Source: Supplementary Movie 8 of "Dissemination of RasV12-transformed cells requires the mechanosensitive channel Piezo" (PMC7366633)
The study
The authors express the oncogene RasV12 in intestinal stem cells and enteroblasts of the adult female Drosophila midgut, follow what the cells do in the tissue, and test whether the mechanosensitive cation channel Piezo plays a part.

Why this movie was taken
It is one of two movies in which piezo is knocked down in RasV12 cells, each with a different RNAi line (here v2796), for comparison with movies of control midguts and of RasV12 without knockdown. RasV12, the RNAi and GFP were switched on together for 2 days at 29 °C with the esg-ts driver. Green is GFP, marking the cells in which the driver is or was active; nothing else is labelled. The dissected posterior midgut is kept alive in culture medium and filmed by confocal microscopy as a single panel, a projection of a 25 µm stack. The film opens with a title card; the clock (h:min:s) is at top right and the recording lasts about 4 h. Interval between frames not stated. Scale bar 250 µm.

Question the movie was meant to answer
Over about four hours, do the green cells change shape or position, and is any green material seen outside the gut?

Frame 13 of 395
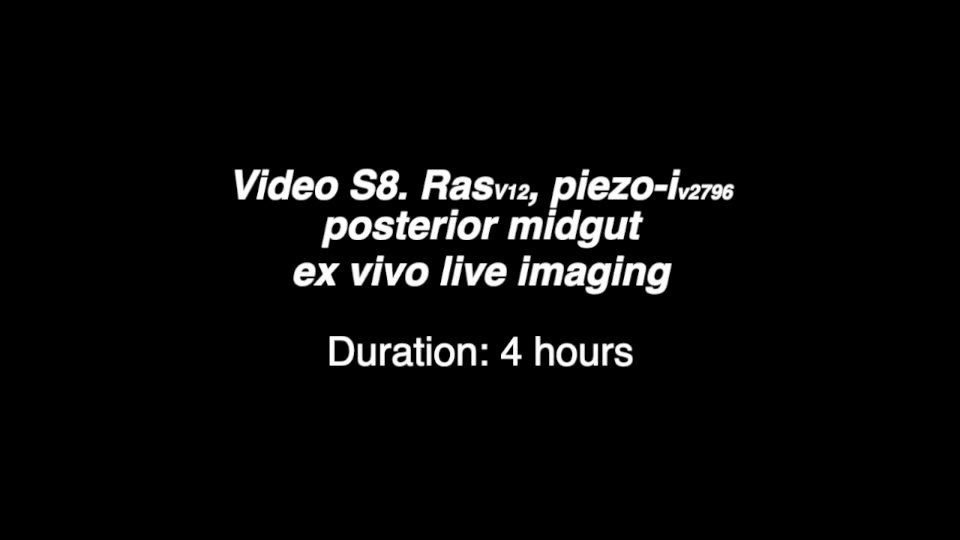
The adult Drosophila posterior midgut is a tube of epithelium one cell thick, made mostly of large absorptive enterocytes with scattered enteroendocrine cells. Small intestinal stem cells sit at its base against the basement membrane, and visceral muscle wraps the outside. A stem cell normally divides to renew itself and produce an enteroblast, which matures into an enterocyte and replaces one that is lost.

Here esg-ts drives RasV12, piezo RNAi and GFP in stem cells and enteroblasts. RasV12 stays locked in its GTP-bound state and keeps MAPK signalling on, which in other midgut work drives proliferation and differentiation. Because GFP persists, it may also mark recent daughters that have left the progenitor state. Piezo opens when membrane tension rises and admits cations, including calcium, so it could couple squeezing or stretch to the cortical actomyosin and protease activity a cell would need to deform and cross the matrix and muscle. Knocking it down asks whether RasV12 cells depend on that input to change shape, move or leave the gut basally.

The tissue's state is still unknown: only the title card, confirming genotype and a four-hour ex vivo recording, is shown, so no cell can yet be judged.

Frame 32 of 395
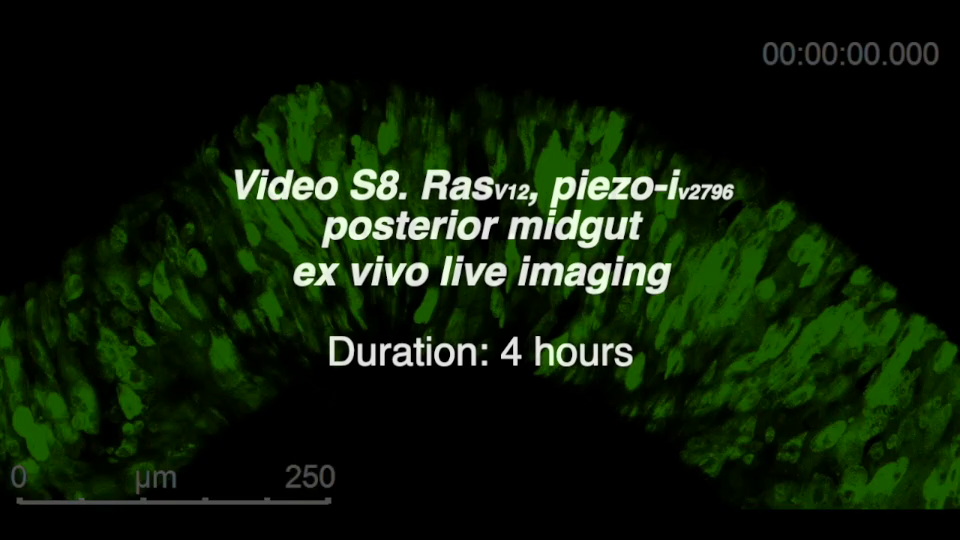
After two days of RasV12 with piezo knockdown, the progenitor lineage has already remodelled this midgut. GFP cells crowd most of the visible epithelium instead of lying as small, scattered cells or pairs, as they do in normal midguts. Many are tens of micrometres long, far larger than a typical resting stem cell, so MAPK signalling has probably driven growth and differentiation toward enterocytes, with inherited GFP still marking the daughters. Division probably added cells too, but none is seen here.

Most long cells point across the gut's length, perhaps packed by their neighbours or aligned with the circular muscle; the projection cannot separate this from apical-basal elongation. Some rounder cells sit at the margin, but none is clearly detached, and the surrounding medium contains no obvious GFP material. Piezo loss therefore has not prevented this expansion or elongation. The clock reads zero, so movement cannot yet be judged, and the dimness comes from the title fade.

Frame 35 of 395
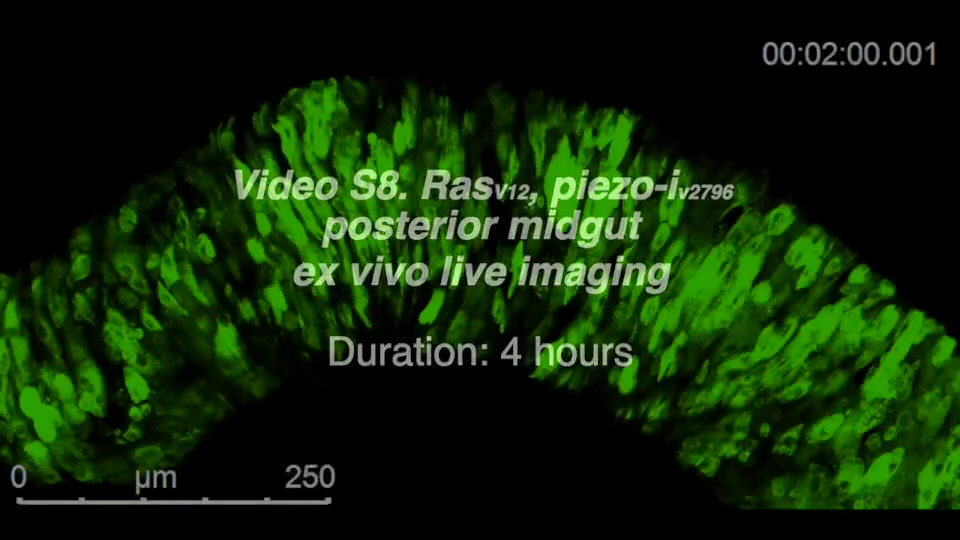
The dissected gut is already deforming in its first two minutes, and it carries the RasV12, piezo-knockdown cells with it. Cells of one arm swing together by about 13–16 µm toward the convex side, the convex wall at the apex of the bend slides about 12–14 µm toward the other arm, and most of that other arm shifts by only 3–8 µm. Neighbours keep their spacing while moving at about 7 µm per minute, far faster than tissue cells crawl, so the bent tube itself is opening. Elastic recoil after mounting or slow visceral muscle tone could drive this; muscle is unlabelled.

Within the moving tissue, individual long cells and the rounded knob on one cell near the outer margin can be matched between the two time points. In other cells, blebs can grow and retract within a minute or two, so the unchanged knob gives no sign of rapid cortical blebbing, though a single interval could miss a full cycle. Slower migration or squeezing through matrix and muscle would need longer to show.

The apparent rise in GFP is the title fade, not new expression. GFP levels differ widely between neighbours, probably reflecting differences in driver activity, dilution in larger daughters, or depth. The medium around the gut still contains no clear GFP material.

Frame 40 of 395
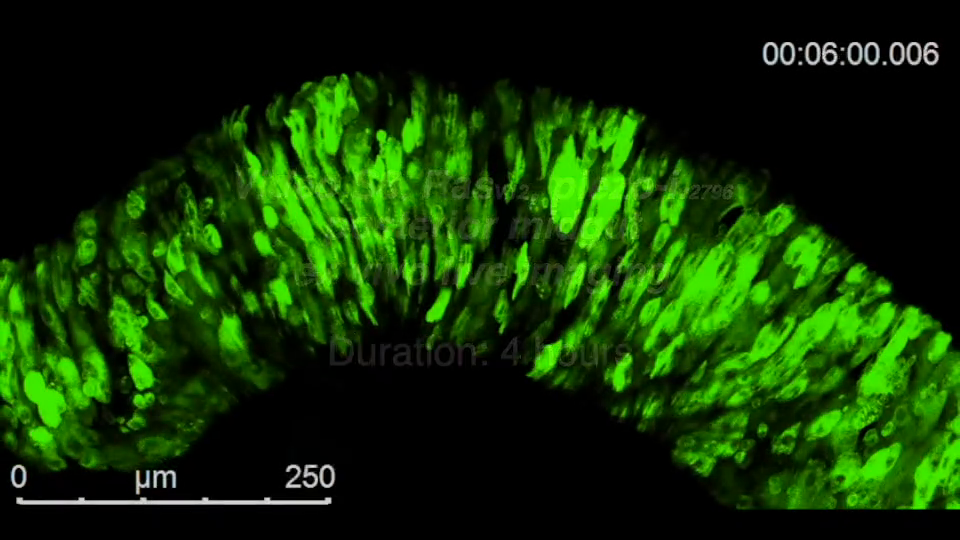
The bend goes on opening, but already more slowly, and the RasV12, piezo-knockdown cells ride along. Over these four minutes one arm of the gut swings another 10–13 µm toward the convex side, its rate falling from about 7–8 µm per minute in the first two minutes of recording to about 2 µm per minute by the end of this interval. The convex wall at the apex slides about 8–9 µm toward the other arm, while the bright pair beyond the bend and most of that arm barely move. Neighbours travel together and keep their spacing, as does the gut margin, so this is passive displacement and not cell migration. The smooth slowing favours elastic recoil of the dissected tube over a contraction, although relaxing muscle tone would look similar; muscle is unlabelled.

Within the moving arm, a lobed cell and a row of small rounded GFP bodies persist with little change. They could be small progenitors, lasting protrusions or fragments of dying cells, but their stability argues against fast blebbing. The rising GFP is still the title fade, and no clear GFP material appears outside the gut.

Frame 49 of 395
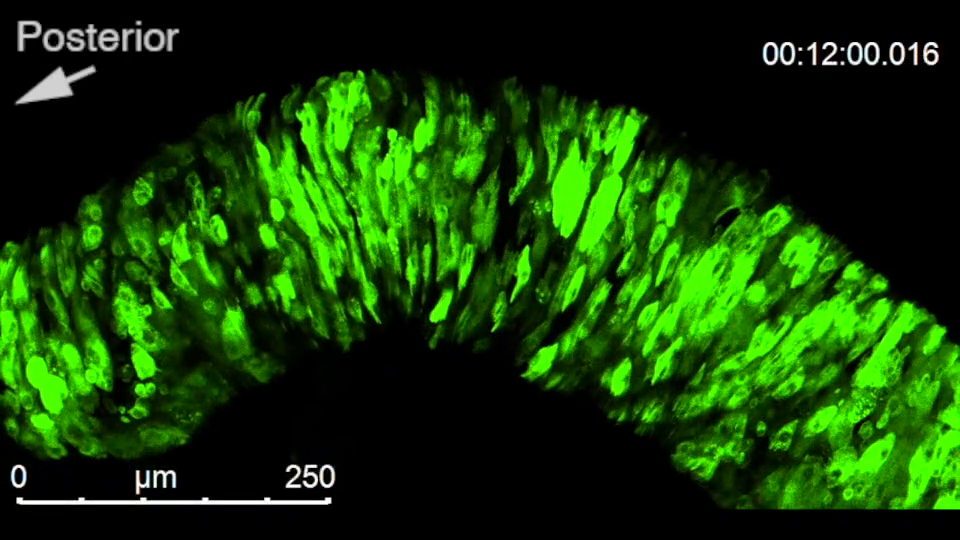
The posterior arm of the gut keeps swinging toward the convex side, so the bend is slowly opening. Over these six minutes its cells move together by another 10–15 µm, in steps at each time point. Those near the convex margin also shift toward the apex of the bend, while cells on the concave side at the bend and most of the anterior arm hardly move. Rotation about a hinge explains this pattern better than cells migrating. Visceral muscle tone or elastic relaxation after dissection probably drives it, and the lack of reversal argues against a quick peristaltic beat.

Within the moving arm, the RasV12, piezo-knockdown cells keep their neighbours, outlines and mottled interiors. A cluster of thin, finger-like tips at the convex margin, the basal side, rides along without clear lengthening. They could be protrusions or the ends of elongated cells. None detaches, and no clear GFP material appears in the medium. With the title gone, GFP brightness is steady.

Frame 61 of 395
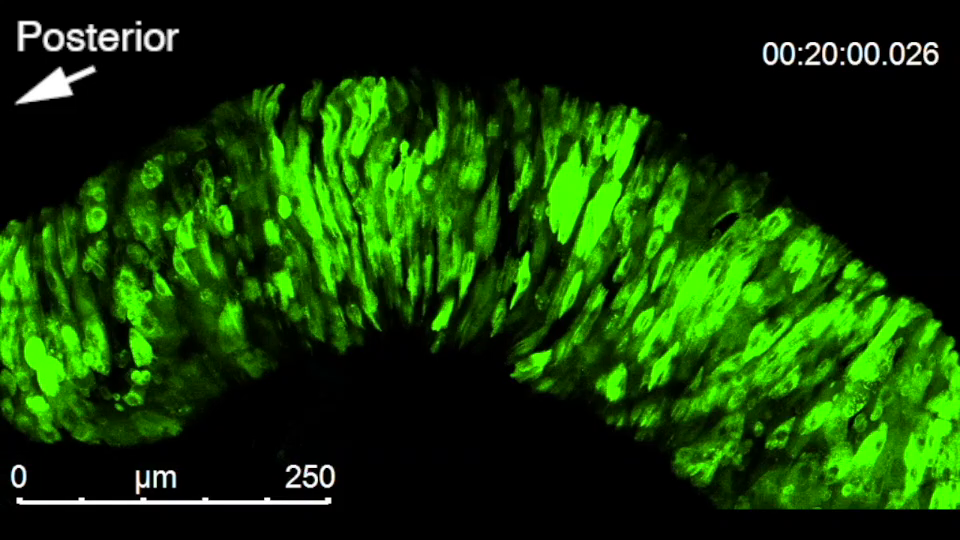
The bend keeps opening at about 2 µm per minute. Over these eight minutes the posterior arm's cells rise another 10–16 µm together, while the anterior arm barely moves. This supports sustained muscle tone or slow elastic relaxation over rhythmic peristalsis.

The motion is now deforming cells passively, and it is no longer a simple rotation about a hinge. Straightening a bent tube shortens its convex wall, and there the bright cell cluster and neighbouring thin tips move about 13–14 µm toward the anterior. Cells in the convex half of the bend also begin to sink, by about 8–9 µm toward the concave side, while the concave ends of long cells move only 1–4 µm. The cells therefore lean and crowd together, a change that needs no activity of their own. One cell on the concave margin now points a more tapered end posteriorly; stretch there is probable, but active protrusion is possible.

Elsewhere, the RasV12, piezo-knockdown cells, including a knobbed one near the apex, keep their features and neighbours. None detaches, and no clear GFP material appears outside.

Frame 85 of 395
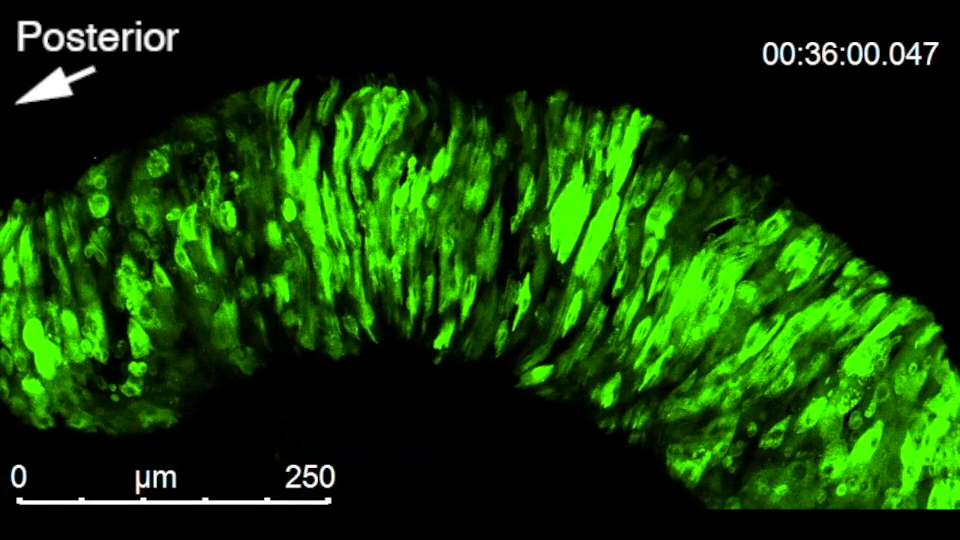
The bend keeps opening, but more slowly. The posterior arm rises another 8–15 µm in 16 minutes, about half its earlier rate, while cells in the middle of the bend continue to sink, by another 10–15 µm toward the concave side, about half of it in the last six minutes. Both shifts flatten the arc, and the concave margin at the bend now sinks too, by about 7–10 µm. The slowing fits elastic relaxation nearing balance, though waning muscle tone would look similar.

At the convex margin, the bright cluster is pushed another 8–11 µm anteriorly, and its tips now curl over in that direction. Shortening of this wall can explain that bending without active crawling.

Within the sinking region, the RasV12, piezo-knockdown cells travel with their neighbours. The knobbed cell keeps its narrow neck and round end, so over 36 minutes this is a stable shape rather than a cycling bleb. No cell detaches, and no clear GFP material appears outside the gut.

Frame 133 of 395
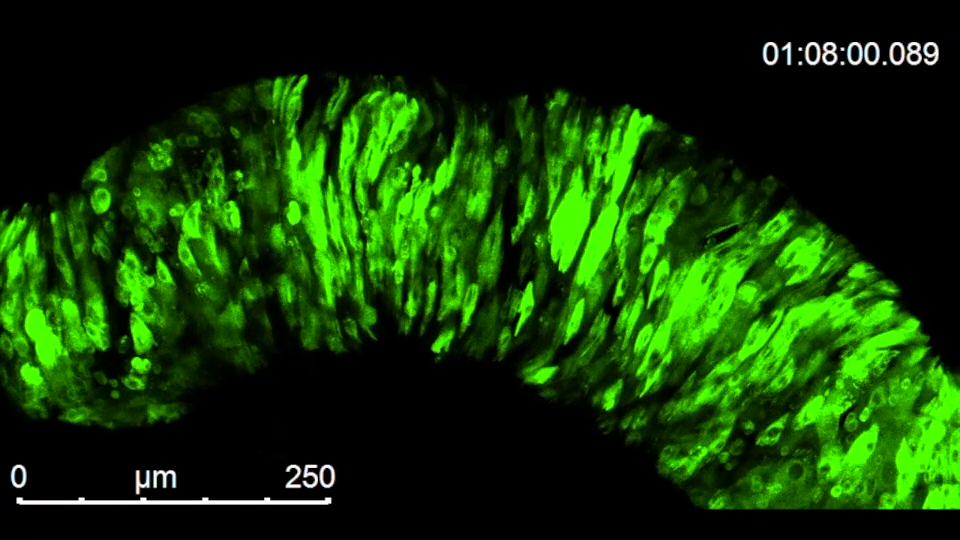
The gut is settling toward mechanical balance. Over these 32 minutes the posterior arm rises only about 8–10 µm, roughly a third of its last rate, while cells in the middle of the bend sink another 6–8 µm. This long decay without reversal favours elastic relaxation over muscle contraction, though fading muscle tone remains possible.

The convex wall is still being compressed. Its bright tips lean slightly further anteriorly, a notch deepens in the posterior margin, and a dark gap between cells in the anterior arm narrows to a slit, although drift in depth could contribute to the narrowing.

The RasV12, piezo-knockdown cells do little of their own. Ring-like round cells, lobed clusters and the knobbed cell keep their shapes and neighbours for over an hour, so these are stable forms, with no visible blebbing, crawling or detachment. One tiny, faint speck drifts briefly beside the convex margin, but no cell is seen to shed it and it could be debris.

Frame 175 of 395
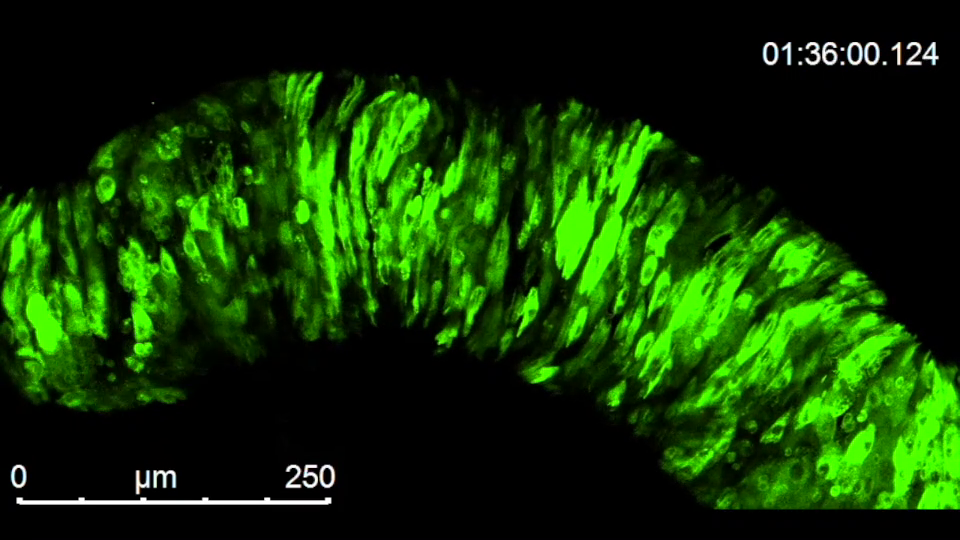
The gut has not settled: it deforms in pulses, which simple elastic decay does not predict. It is almost still until about 1 h 16 min. Between then and about 1 h 24 min the bright tips on the anterior side of the bend sink about 9 µm and the bright pair about 5 µm; both then partly recover, and a second surge comes in the last few minutes. By the end the tips have sunk about 14 µm, the convex wall has slid 8–10 µm anteriorly, and the posterior arm has risen 8–13 µm, most of that late. Cells on the concave margin move little, so the tube narrows locally and a step forms in the anterior arm's convex margin. Surges with a partial recoil suggest weak muscle tone, or buckling and release of the compressed wall.

The RasV12, piezo-knockdown cells lean and are carried by this strain. The brightest pair, a spindle-shaped cell with a thin process, and the small lobed bodies near the bend keep their outlines and neighbours. One small bright cell near the concave edge of the posterior arm streaks out and dims as that arm surges; it probably rolls out of the imaged depth, since no bright body appears in the medium beside it.

A subcellular GFP speck appears repeatedly in the medium beside the posterior arm. Its origin is unseen, so it could be a shed fragment or debris, not evidence of a cell leaving.

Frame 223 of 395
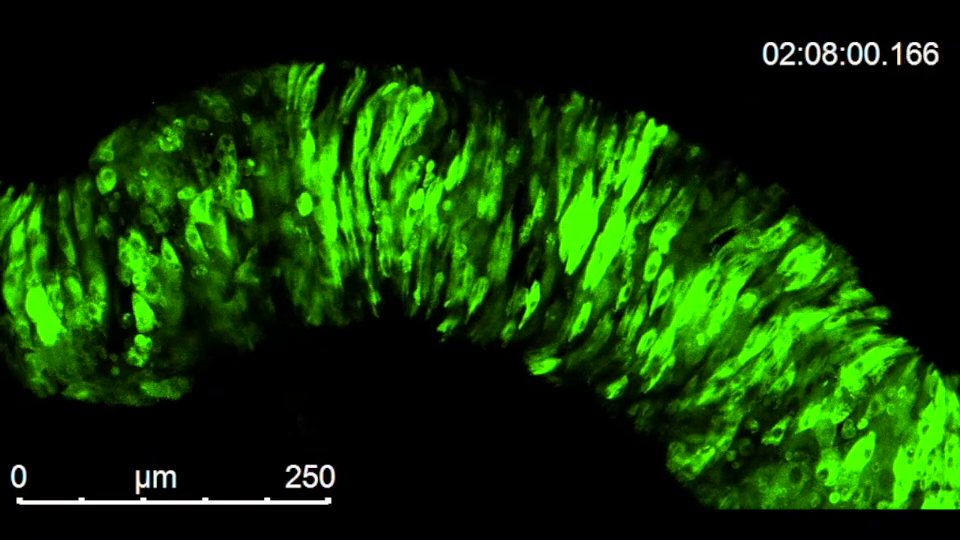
The gut is now tilting gently as a whole, and the burst in the convex wall has not continued. Over these 32 minutes the posterior arm and the bend rise together by about 4–9 µm, while the convex tips further along the anterior arm drop by a similar amount. The middle of the bend had been sinking, so its rise is a reversal that simple elastic straightening does not predict. Weak muscle tone or movement of the whole explant could cause it.

Most RasV12, piezo-knockdown cells ride this drift. The bright pair, the small rounded bodies near the bend and the cell on the concave margin keep their outlines and neighbours. One structure deep in the anterior arm changes on its own: a bright bulb at the end of a thin stalk, beside a ring-shaped cell, shortens from about 13 to 10 µm at nearly constant width. It could be a cell body or protrusion drawing in, or a swelling like a slow bleb. The slit in the anterior arm widens and narrows without a trend, probably from strain or changing depth. Some anterior tips look more tapered, but they move with their neighbours, so active extension is not established.

No cell detaches. The speck beside the posterior arm seems to hold its place as the gut margin approaches, which favours loose debris over material attached to a cell.

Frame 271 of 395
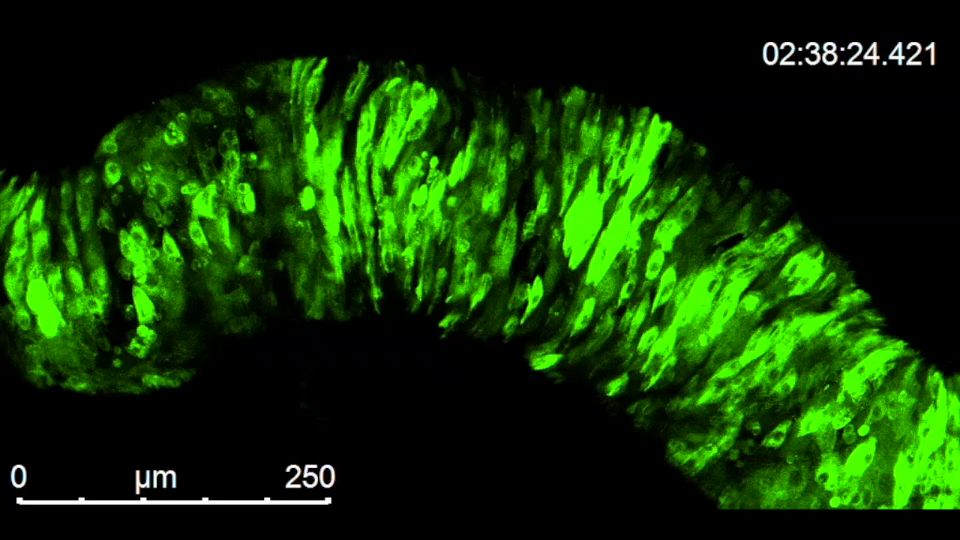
The gut keeps drifting and straightening slowly, and most RasV12, piezo-knockdown cells are still carried rather than moving themselves. Over 30 minutes the posterior arm rises about 5–9 µm, and the bend, with its bright pair and concave-margin cell, follows by only 2–5 µm while shifting slightly anteriorly. The anterior arm's convex tips settle a few µm in the opposite direction. This gradual tilt without a beat again suits relaxation or weak muscle tone.

The stalked bulb in the anterior arm is the exception. It widens from about 7 to 8 µm and is almost round, set off from its stalk by a clearer neck, while the cells around it hold still. This slow rounding cannot come from the tilt of the tube. A rounding progenitor, a slow swelling or an early dying cell would all look like this; nothing here reports which.

The slit in the anterior arm opens within the first 10 minutes and stays open with small fluctuations. Strain probably parts neighbouring cells or brings an unlabelled space into the imaged depth; nothing shows a cell leaving it.

The rounded bodies near the bend and the long cells keep their outlines and neighbours, with no visible bleb cycles or detachment. The speck beside the posterior arm stays put as the margin approaches, which supports loose debris.

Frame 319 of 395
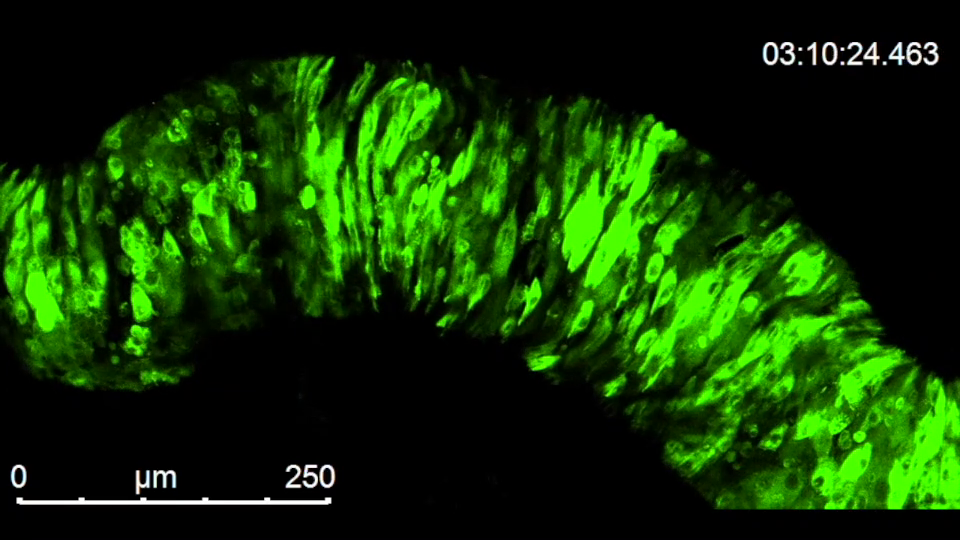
The explant's deformation is slowing: over these 32 minutes the posterior arm rises only about 2–5 µm, the bright pair and the concave-margin cell barely move, and the anterior arm's convex tips settle by a few µm. This again fits residual relaxation or weak muscle tone, without any beat.

Local strain within the anterior arm still probably separates neighbours. The slit persists with modest fluctuations, and a small dark space beside the convex tips near the bright pair becomes rounder and clearer toward the end. Unlabelled cells, an opening between cells or a change in depth could explain it. Nearby tips bend over it slightly, and others further anteriorly look more separated and finger-like. Tilting of packed cells could do this, so active protrusion is not shown.

The stalked bulb deeper in that arm is now a near-sphere of about 9–10 µm, still joined to its stalk. It has taken more than an hour to round up, and it neither divides nor retracts, so it is unlike a blebbing cycle and slow for a mitotic cell. Other RasV12, piezo-knockdown cells keep their long or rounded shapes and their neighbours. After more than three hours I see no cycling blebs, crawling or detachment, and no GFP-positive cell in the medium. That fits a need for Piezo in leaving the gut, but requires the RasV12 comparison.

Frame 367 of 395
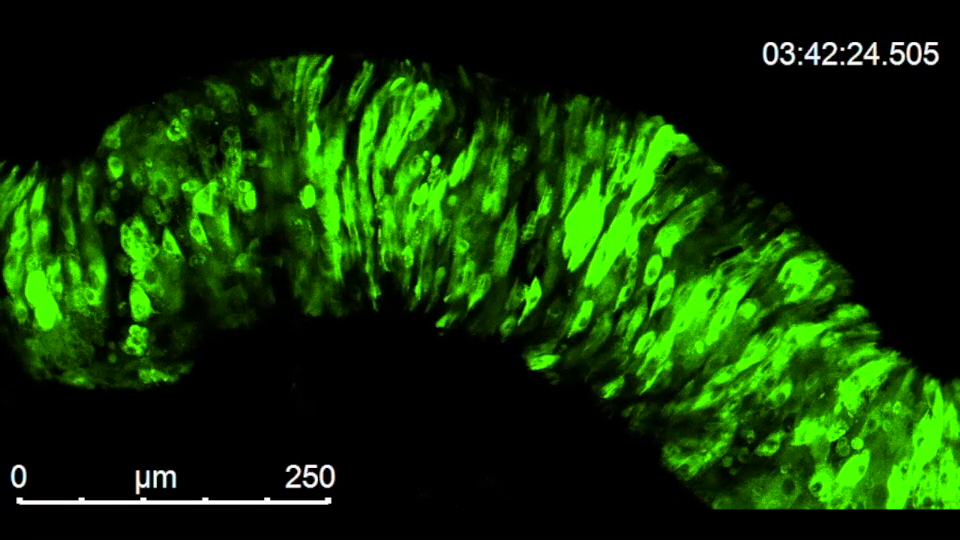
The gut is now close to mechanical rest. Over these 32 minutes the posterior arm, the bright pair and the concave-margin cell stay almost fixed, while cells around the slit in the anterior arm sink by only about 5 µm. Residual relaxation is fading, and any muscle tone left is too weak to bend the tube.

Small strains continue along the anterior arm's convex wall. The slit narrows, reopens and ends slimmer than before, so it is not a steadily growing gap. One cell's tip becomes blunter beside a new shallow notch, and the bright tips look thicker and less separate. Crowding or a change in depth could produce both, which weakens my earlier impression that the tips were becoming more finger-like.

With passive motion this low, cell crawling should be easier to see, yet the RasV12, piezo-knockdown cells keep their neighbours and overall shapes. None detaches, and no GFP-positive cell appears outside the gut.

